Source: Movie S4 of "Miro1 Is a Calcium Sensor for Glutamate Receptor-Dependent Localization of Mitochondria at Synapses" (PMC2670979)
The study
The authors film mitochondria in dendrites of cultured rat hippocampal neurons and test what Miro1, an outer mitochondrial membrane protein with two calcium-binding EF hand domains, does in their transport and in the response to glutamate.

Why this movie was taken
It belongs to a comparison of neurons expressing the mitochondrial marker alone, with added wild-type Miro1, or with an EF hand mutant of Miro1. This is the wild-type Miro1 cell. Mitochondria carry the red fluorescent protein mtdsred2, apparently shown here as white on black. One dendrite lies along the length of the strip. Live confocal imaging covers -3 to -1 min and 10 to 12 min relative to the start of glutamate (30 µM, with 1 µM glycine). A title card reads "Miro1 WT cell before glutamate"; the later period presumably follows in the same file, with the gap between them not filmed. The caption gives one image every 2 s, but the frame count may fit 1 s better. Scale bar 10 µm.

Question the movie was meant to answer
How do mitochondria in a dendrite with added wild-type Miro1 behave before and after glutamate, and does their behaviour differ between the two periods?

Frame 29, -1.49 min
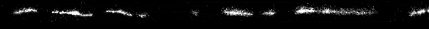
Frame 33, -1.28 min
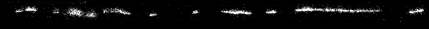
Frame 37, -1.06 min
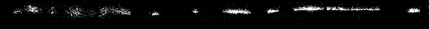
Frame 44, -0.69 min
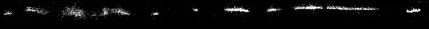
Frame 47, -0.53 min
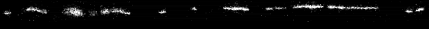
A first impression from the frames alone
The dendrite passes through focus on a regular cycle of about 24 images, with its two halves in antiphase. Near-end mitochondria are sharp near frames 29, 56, 80, 104 and 128 and blurred near 37-44, 63-69, 87, 111 and 136. The far half is fuzzy when the near half is sharp. Such regular antiphase suggests a dendrite tilted through the focal plane while the plane, or the neurite, moves rhythmically (inference). A heater or focus-control cycle is likeliest; rhythmic tension in the culture is less likely. It matters because a 60-image lag is about 2.5 cycles, so the baseline self-correlation of 0.25 compares opposite focus states and may overstate the loss of arrangement. Joins and breaks read near one focus extreme are also less safe. The directly visible baseline runs are not explained by focus.

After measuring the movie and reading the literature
Baseline movie drifts through focus every 25 seconds
Before glutamate, one dendrite slips in and out of focus about every 25 images, blurring one end and then briefly the other, most likely because of the microscope set-up, and this hardly changes the conclusion that its mitochondria stop.

What drives this cycle was not tested: the movie has no heater record, z-stack or fixed object. What can be seen is that mitochondria at the left end of one dendrite seem to dissolve and snap back before glutamate because they pass in and out of focus.

Measured as width across the dendrite, the near end is sharpest at frames 30, 55, 79, 104 and 129, with one spectral peak at 24.8 frames. The far half is fuzziest at 31, 55, 80, 105 and 129: 5 of 5 within one frame of a near-end sharp moment. No non-zero circular shift and none of 20,000 random spacings aligned as well. Near-end signal falls as width rises. The observation is confirmed, in one dendrite and one period.

It needs correcting. The far half is not a mirror image; it is fuzzy for only a few frames. The cycle is lopsided, losing focus in 7-10 frames and regaining it in 15-18. Weaker evidence: the far spectrum alone is not significant, and the near-far correlation of -0.44 has p=0.069 under phase randomisation.

After glutamate the near end has no cycle, and a half-pixel injected blur would have been seen. The far half is undecided, because the same injection was not recovered there. None of four other movies shows the cycle, though S2 and S5 are sensitive only to larger blur and S1 and S3 had no control. However, Supplementary Figure 3B', a Miro1-knockdown dendrite with still mitochondria, shows four dark bands about 26-30 s apart by eye. That points to the set-up, in a second cell.

The feared consequence is small. Image similarity declines smoothly with lag, and opposite focus states cost 0.02-0.04, against a baseline-to-glutamate difference of about 0.4 to 0.7 at lag 60. The arrest stands. Extra apparent breaks at the near end when blurred depend on threshold, so that remains a caution.

Methods describe an upright microscope with a water-immersion lens, 37 C medium at 5 ml/min and one frame per second. Heater switching and suction level both fit; the pixels cannot choose. The passages and supplement text read do not mention it, although Figure 3C' carries faint bands. The nearest paper opened, PMC5943362, reports slow thermal focus drift. Self-driven bending of the neurite is unlikely but not excluded. Verdict: a real, regular imaging artefact with little effect on the biology.

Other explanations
(1) Rhythmic bending or tension of the neurite itself, about 8%. For: seen in the baseline and not at the near end after glutamate; near-end y centroid follows blur (r=-0.76; far -0.28 to -0.40). Against: spacing 24-25 frames in 4 of 4 intervals; opposite timing at the two ends; similar banding in an unrelated knockdown dendrite. Blur itself can move the centroid. Not excluded: no fixed object lies in the strip. (2) Mitochondrial swelling or depolarisation, about 2%. Against: near-end organelles change together and far ones oppositely, smeared rather than rounded. (3) Spliced, repeated or compressed frames, about 1%. Against: only title cards are static; tracks are continuous. (4) Chance or fusion/fission, about 1%. Against: 5 of 5 aligned events, 0 of 20,000 random spacings.

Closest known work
Nearest opened: PMC5943362 (passages): names thermal drift as a cause of focus loss; letting the chamber vary by 3 C moved the stage position 40 um over 24 h. Same: temperature shifts focus. Differs: slow yeast recording, no 25 s cycle. PMC10953376 (passages): thermal and other fluctuations defocus samples; no short periodic cycle in the passages. PMC4630299 (passages): neuronal mitochondrial tracking with auto-adjusted focus; no focus cycle in the passages. Six searches (titles and abstracts) gave nothing closer. What is left as new: only that this published movie has a 25-frame focus cycle, and its small effect; no biology.

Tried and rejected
Mirror-image antiphase: rejected, far half blurs only briefly. Second far hump: 3 of 4 cycles, not significant. Inflated loss of baseline self-correlation: effect only 0.02-0.04. Near-end fragment count rising with blur: threshold dependent, so my earlier r=0.37 is not significant. Cycle after glutamate: absent near; far undecided because the injection control failed there. Ridge contrast after glutamate: noisy, no positive control. Cycle in S2/S5: not found, sensitivity 1.0-1.5 px. Sideways wobble of the whole strip: near end only. Repeated frames: title cards only.

